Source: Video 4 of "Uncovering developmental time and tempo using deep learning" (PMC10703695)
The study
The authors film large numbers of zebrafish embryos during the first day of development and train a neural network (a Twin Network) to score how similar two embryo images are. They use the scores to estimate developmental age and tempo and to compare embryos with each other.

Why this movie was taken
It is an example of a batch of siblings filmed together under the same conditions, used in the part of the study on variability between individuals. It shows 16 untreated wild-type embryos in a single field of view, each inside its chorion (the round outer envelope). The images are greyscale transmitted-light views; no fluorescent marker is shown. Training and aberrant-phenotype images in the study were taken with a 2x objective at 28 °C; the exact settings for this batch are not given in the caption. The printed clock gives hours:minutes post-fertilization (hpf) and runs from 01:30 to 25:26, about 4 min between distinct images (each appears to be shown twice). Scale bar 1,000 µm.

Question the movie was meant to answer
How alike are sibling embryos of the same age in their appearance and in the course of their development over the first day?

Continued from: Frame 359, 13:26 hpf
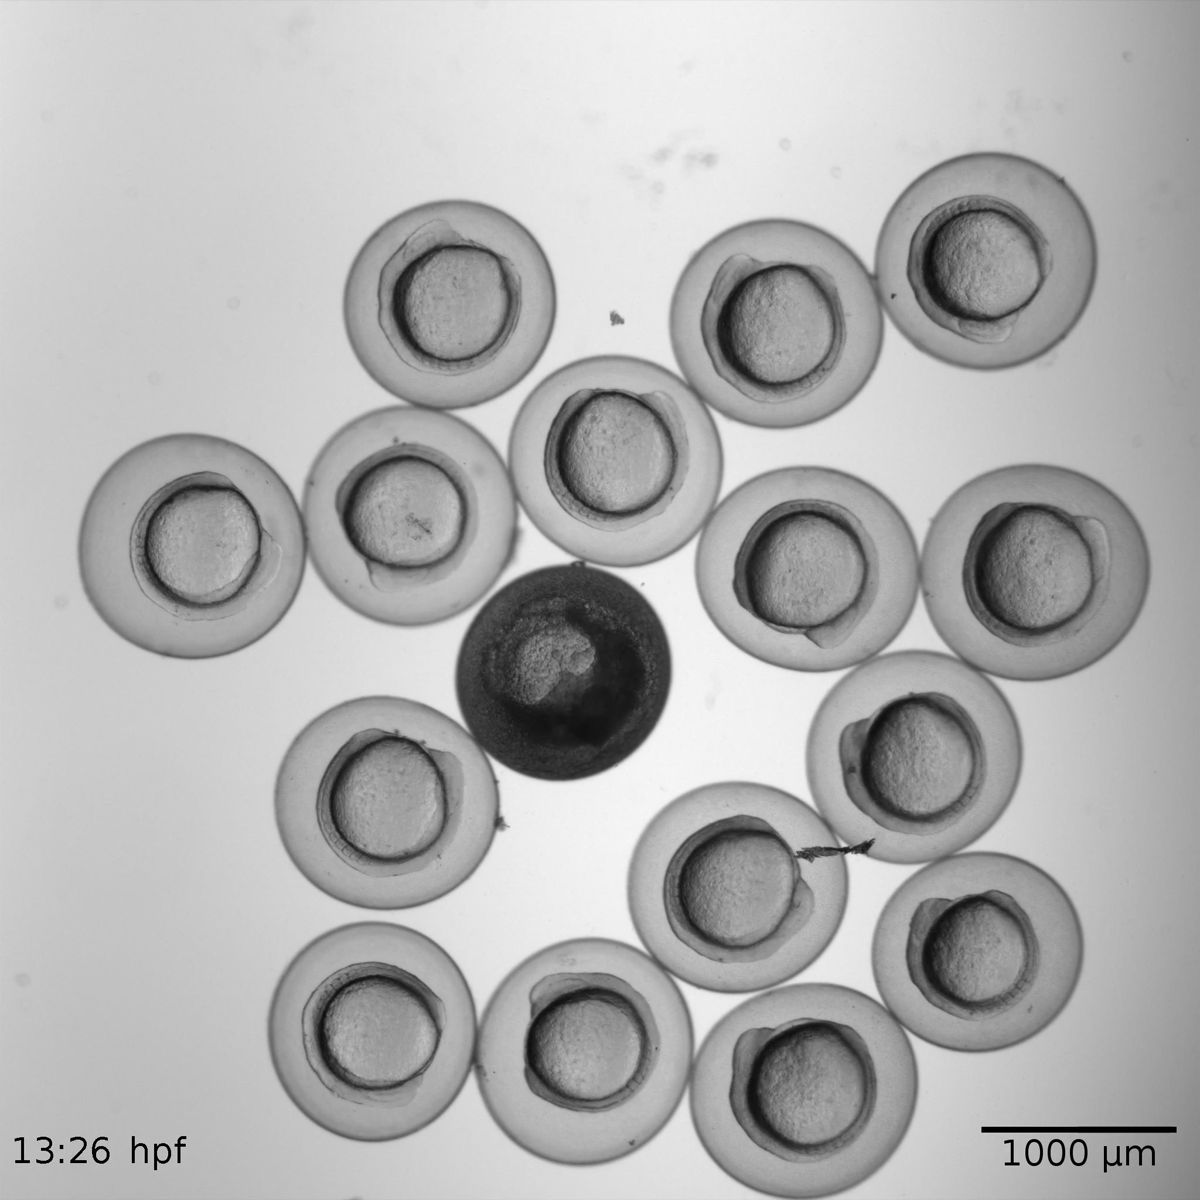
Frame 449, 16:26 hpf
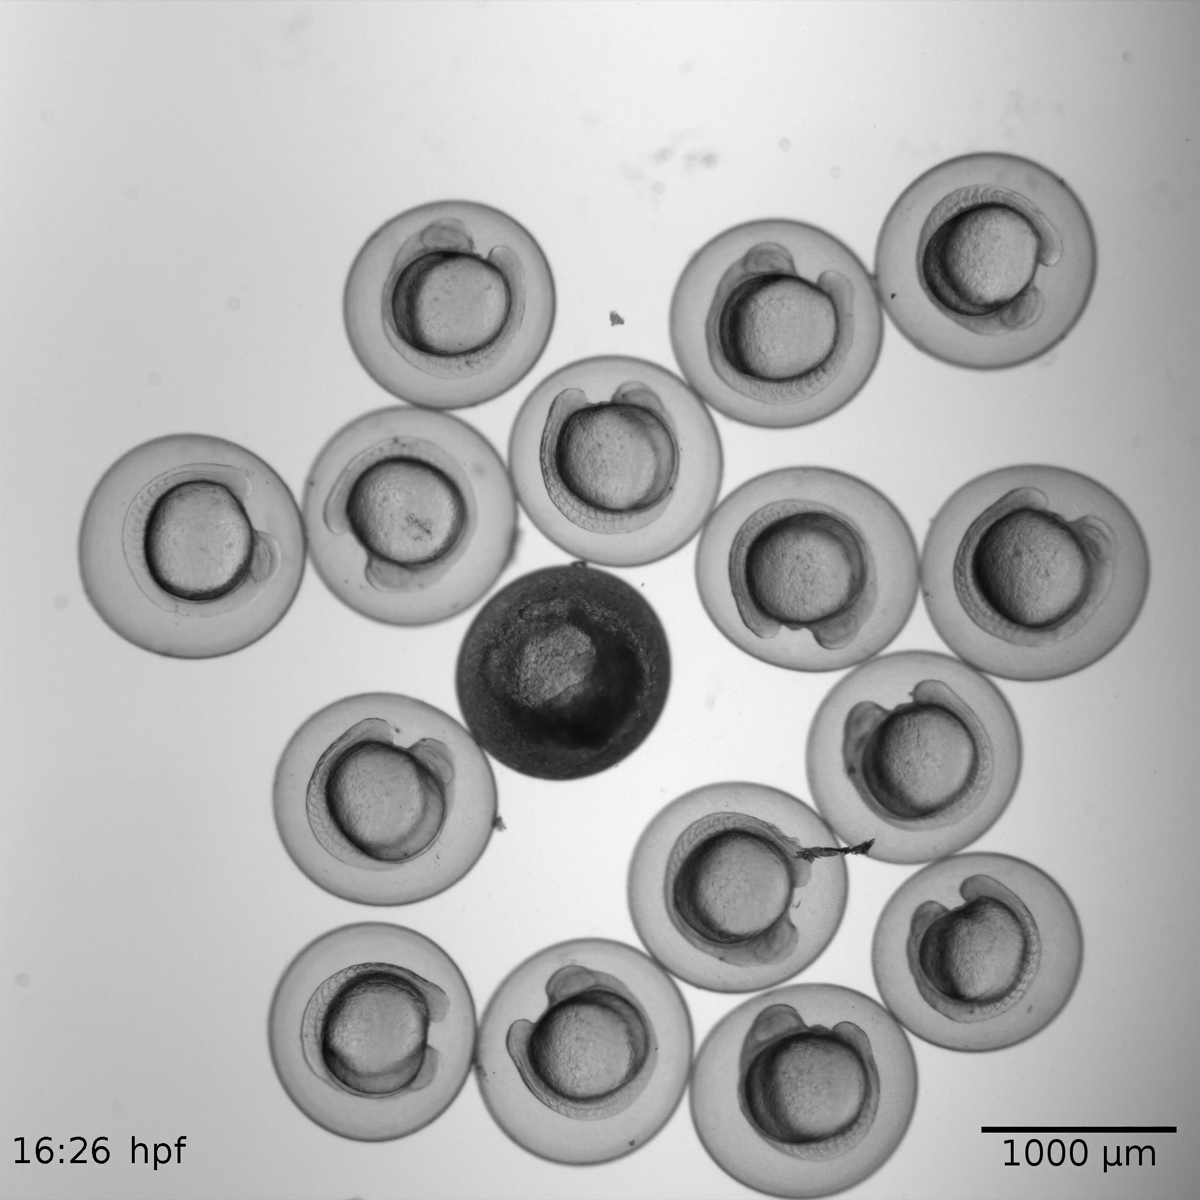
The fifteen survivors continue segmentation while shaping a head and beginning to free a tail. In the embryo just above the dead one, somite blocks now fill a longer stretch of trunk than at 13:26. The standard series expects about 14 by now; in zebrafish generally, the tail bud keeps supplying presomitic cells as somites separate anteriorly. In the embryo left of and below the dead one, one end becomes a rounded lobe, probably brain with the optic primordium. The other becomes a tapered tip, probably the tail bud, with a distinct notch between them. Growth is gradual, and both ends stand clear of the yolk by about 15:54-16:26. Tail outgrowth probably combines progenitor supply with axial elongation; notochord vacuole swelling usually adds stiffness and length later.

A yolk crescent below the head appears in several siblings, so yolk reshaping explains it better than one embryo rolling. From about 13:58 the whole chorion of the embryo left of and below the dead one also rocks between images, by up to about 35 µm, while the embryo inside keeps its shape. No muscle movement is visible yet, so the cause is probably outside it, perhaps fluid flow.

Most siblings reach this two-lobed form together, so tempo stays close, although orientation hides small differences. The dead remnant merely compacts.

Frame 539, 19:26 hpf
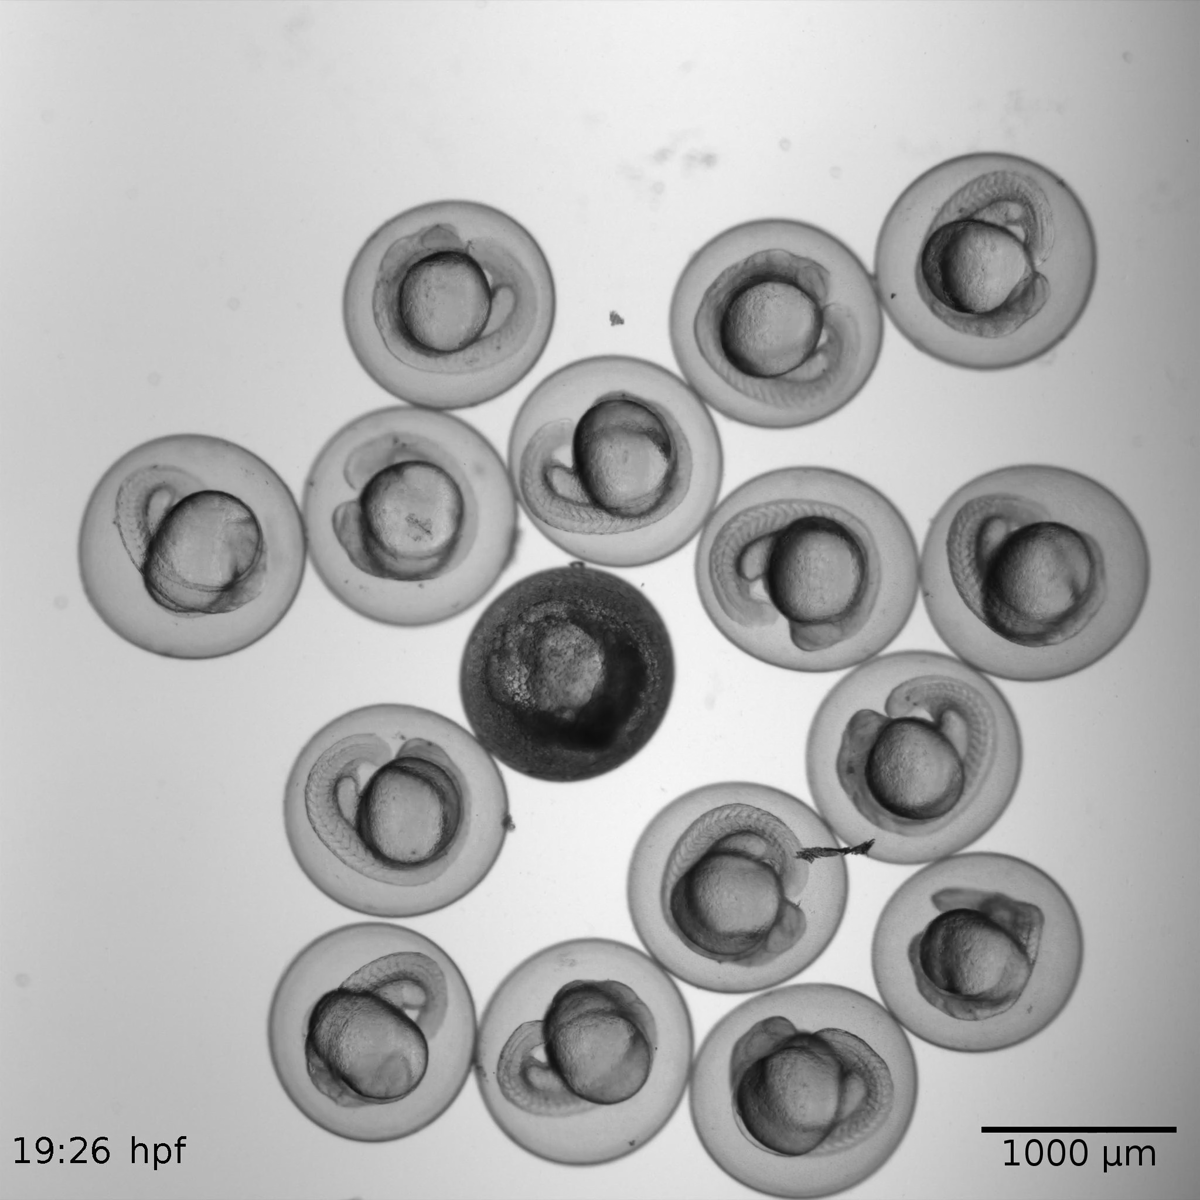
The fifteen survivors reshape their yolk and lengthen the tail while their somites mature. From about 17:26 in the leftmost embryo, and by 17:54-18:26 in several others, the posterior yolk narrows into a pale lobe, the yolk extension, beside the straightening trunk. Surrounding tissues probably squeeze it as the axis lengthens, though the mechanism is less settled than somitogenesis. The tail bud lifts clear of the yolk. In the embryos right of and below-left of the dead one, trunk somites become chevrons, reflecting muscle differentiation and, in other zebrafish work, mechanical coupling to axial tissues.

The leftmost embryo turns once at 18:30 and then lies still, and the bottom-left and the one just above the dead embryo also turn between 18:34 and 18:42; isolated turns like these could be twitches or passive rolling as yolk weight shifts. From 19:14 to 19:26 another five siblings begin to change pose between images, which a gradual shift in weight explains less well. Coiling normally starts near 17 hpf, driven by electrically coupled spinal neurons (PMC8492062), so these are probably its first visible effects; weaker contractions may have gone unseen at four-minute sampling.

Extension onset differs by perhaps an hour, partly through orientation. The dead remnant loosens into coarse granules, consistent with passive breakdown.

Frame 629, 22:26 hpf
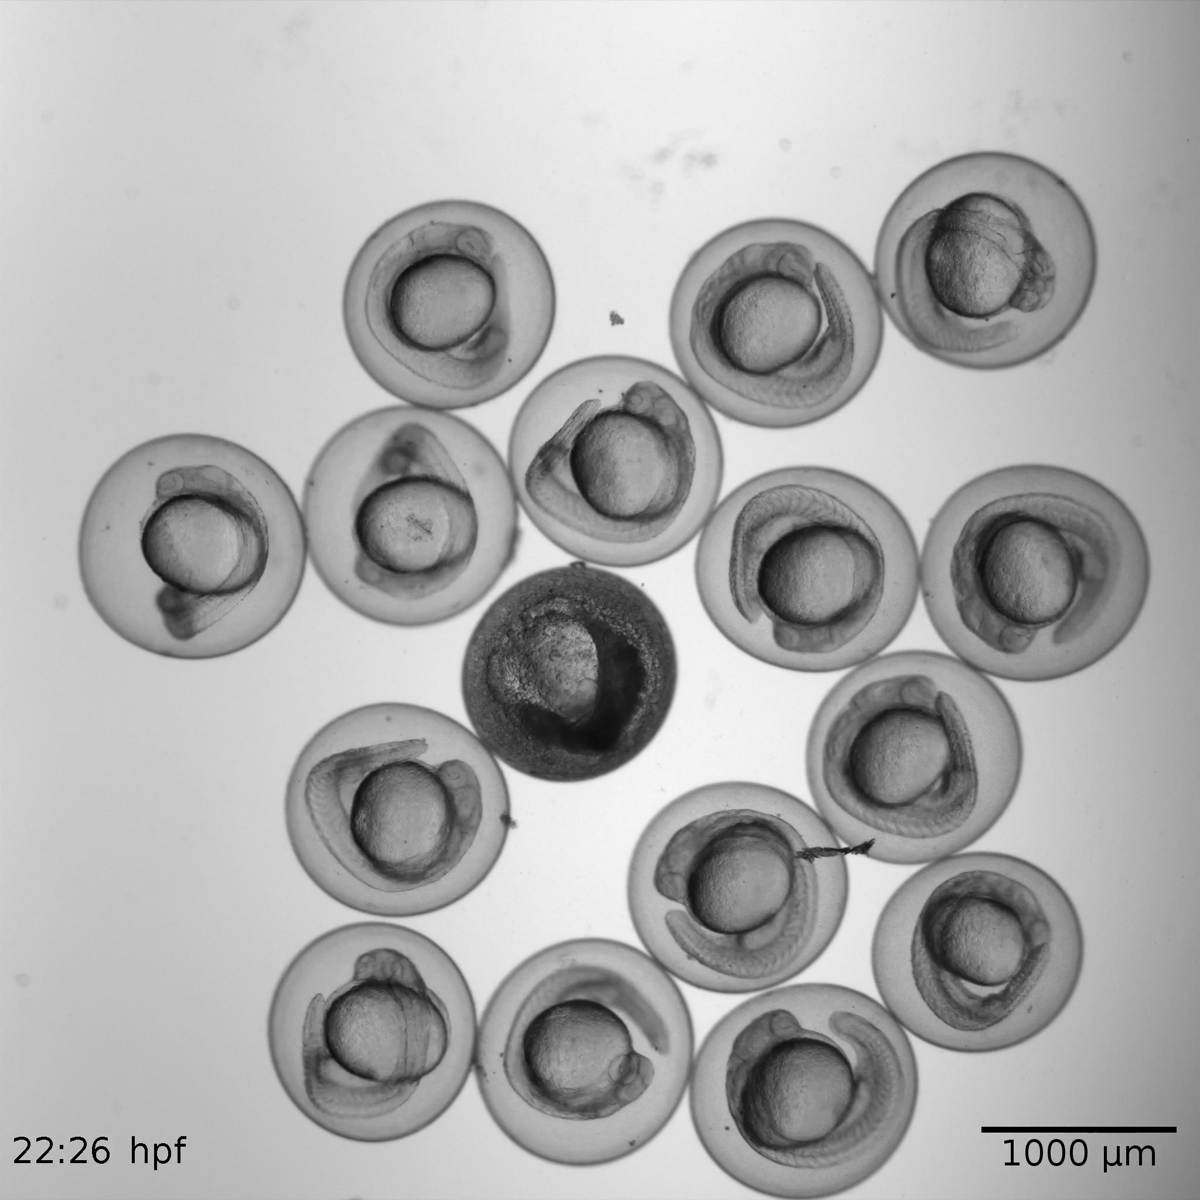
The fifteen survivors now move with their own muscles while the tail continues to lengthen. Repeated pose changes become sustained at different times, from about 19:34 in the embryo just above the dead one to 20:38 in the one right of and below it, and after 21:00 nearly every sibling ends each four-minute step in a new pose. The embryo left of and below the dead one swings its trunk to the opposite side by 20:26 and back by 20:58, and by 22:26 its tail is straight, with a sharp bend behind the yolk. Such persistent reversals make passive rolling unlikely as the main cause. In other zebrafish work, spontaneously active spinal neurons drive coiling, up to about once a second near 20 hpf (PMC8492062); individual contractions are too quick to resolve here.

The curled, blunt tails become longer and tapered, clear of the yolk in many siblings by 21:54. Vacuolating notochord cells probably now add stiffness and length. In the same lower-left embryo, a ringed structure appears in the head, probably the eye with its lens.

Movement onset thus spreads over about an hour, and thereafter siblings look less alike mainly through posture, with no survivor clearly behind. The dead remnant only settles.

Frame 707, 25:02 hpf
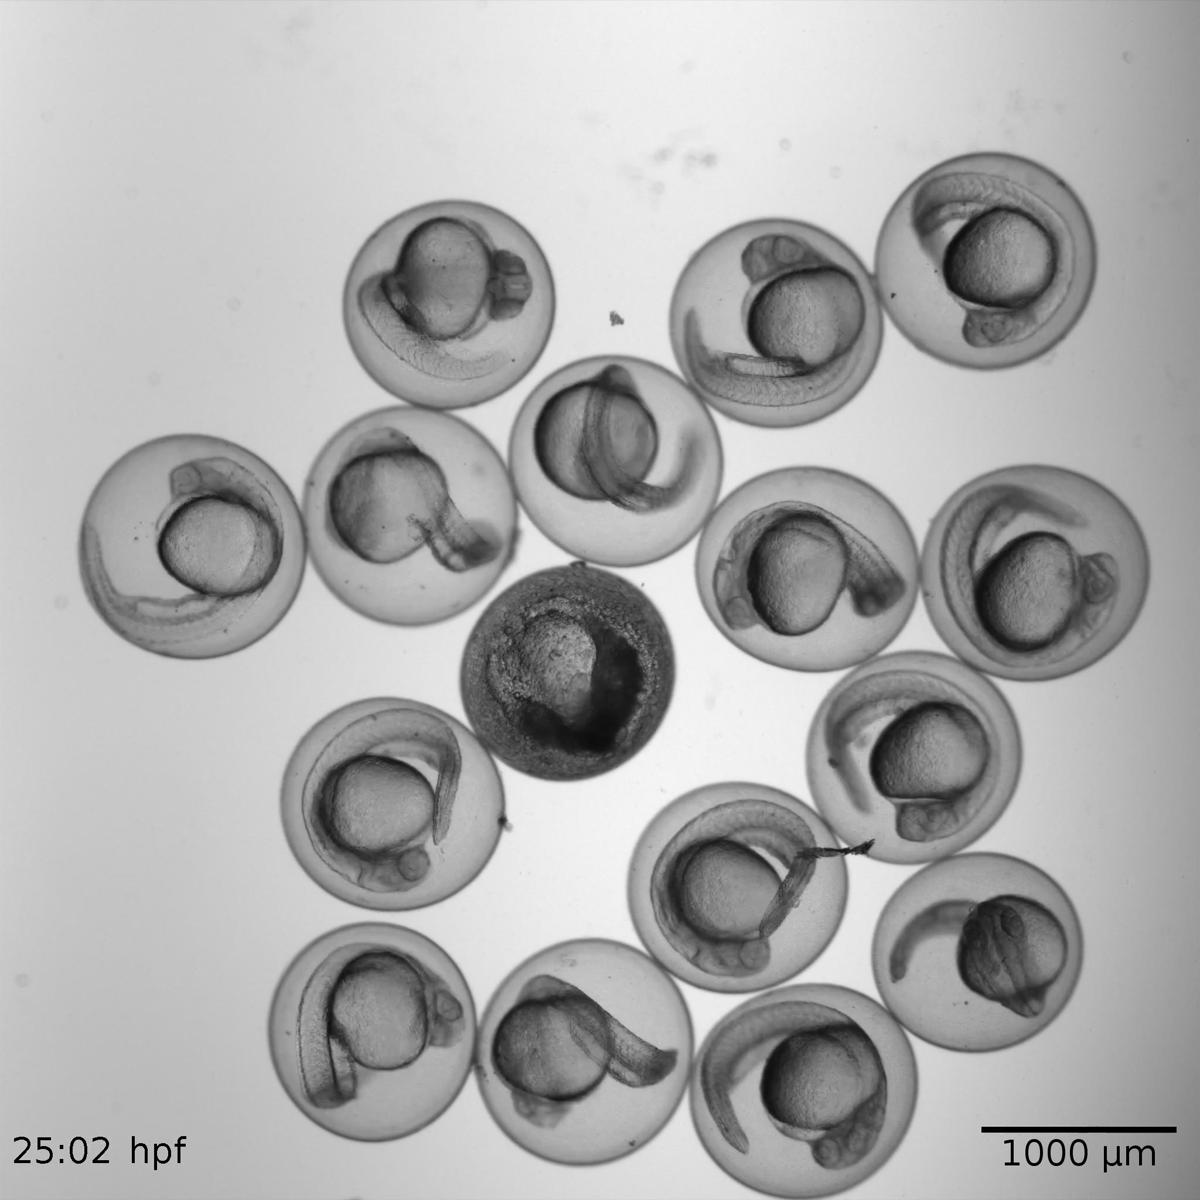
The fifteen survivors have reached about the one-day stage, with a longer, more independently mobile tail and vigorous turning inside the chorion in almost every four-minute step. The embryo below and right of the dead one carries its head from one side of the chorion to another: it lies one way at 22:50, another at 23:06, is back near the first pose at 23:18, then turns again; by 25:02 its tail crosses beside the yolk. Spinal motor output therefore rotates the whole body and can also bring it back. In other zebrafish work, successive left and right coils appear around 24 hpf (PMC8492062), with glycinergic crossed inhibition helping to alternate them, but four-minute sampling cannot show that here.

The leftmost embryo's slender tail now sweeps along the chorion wall, consistent with continued axial elongation and notochord stiffening. In the embryo left of and below the dead one, the eye is a clear round cup. No obvious dark pigment appears, although retinal melanin normally begins near 24 h; faint pigment could be missed.

All survivors share this body form, so their differences remain mainly postural. The dead remnant scarcely changes.

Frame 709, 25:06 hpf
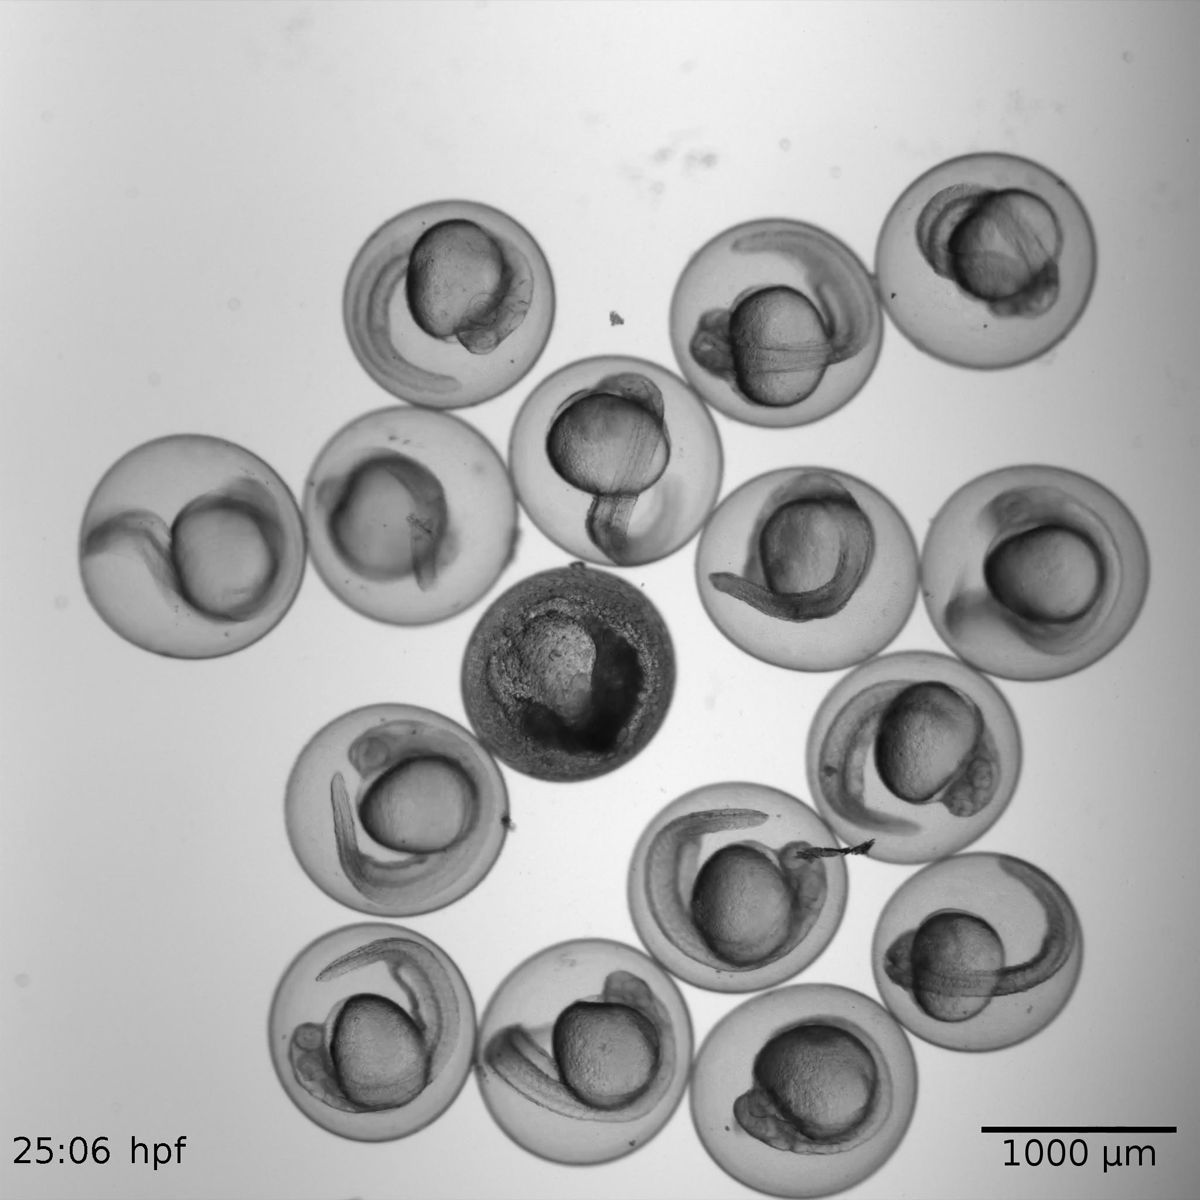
All fifteen survivors change pose inside their chorions within a single four-minute step, some by a whole-body turn and a few more modestly, so spinal circuits and trunk muscle keep reorienting the body. The embryo left of and below the dead one rotates by roughly half a turn, swapping the positions of its head and tail. Its chorion also shifts by about 35 µm, but it has rocked this far between images since before any muscle movement, so that shift is not evidence of a push from within. The embryo below and right of the dead one swings its head to the opposite side of the yolk and frees its tail. The dead remnant keeps its shape and moves only slightly, which argues for active movement over dish motion.

Shared timing need not mean a shared trigger. One-day embryos in other work coil repeatedly each minute, so independent bouts could change every pose between images. Touch responses also exist by this age, though, so a brief disturbance cannot be excluded.

Body form is unchanged: these differences reflect behaviour, which an image comparison could mistake for developmental divergence.

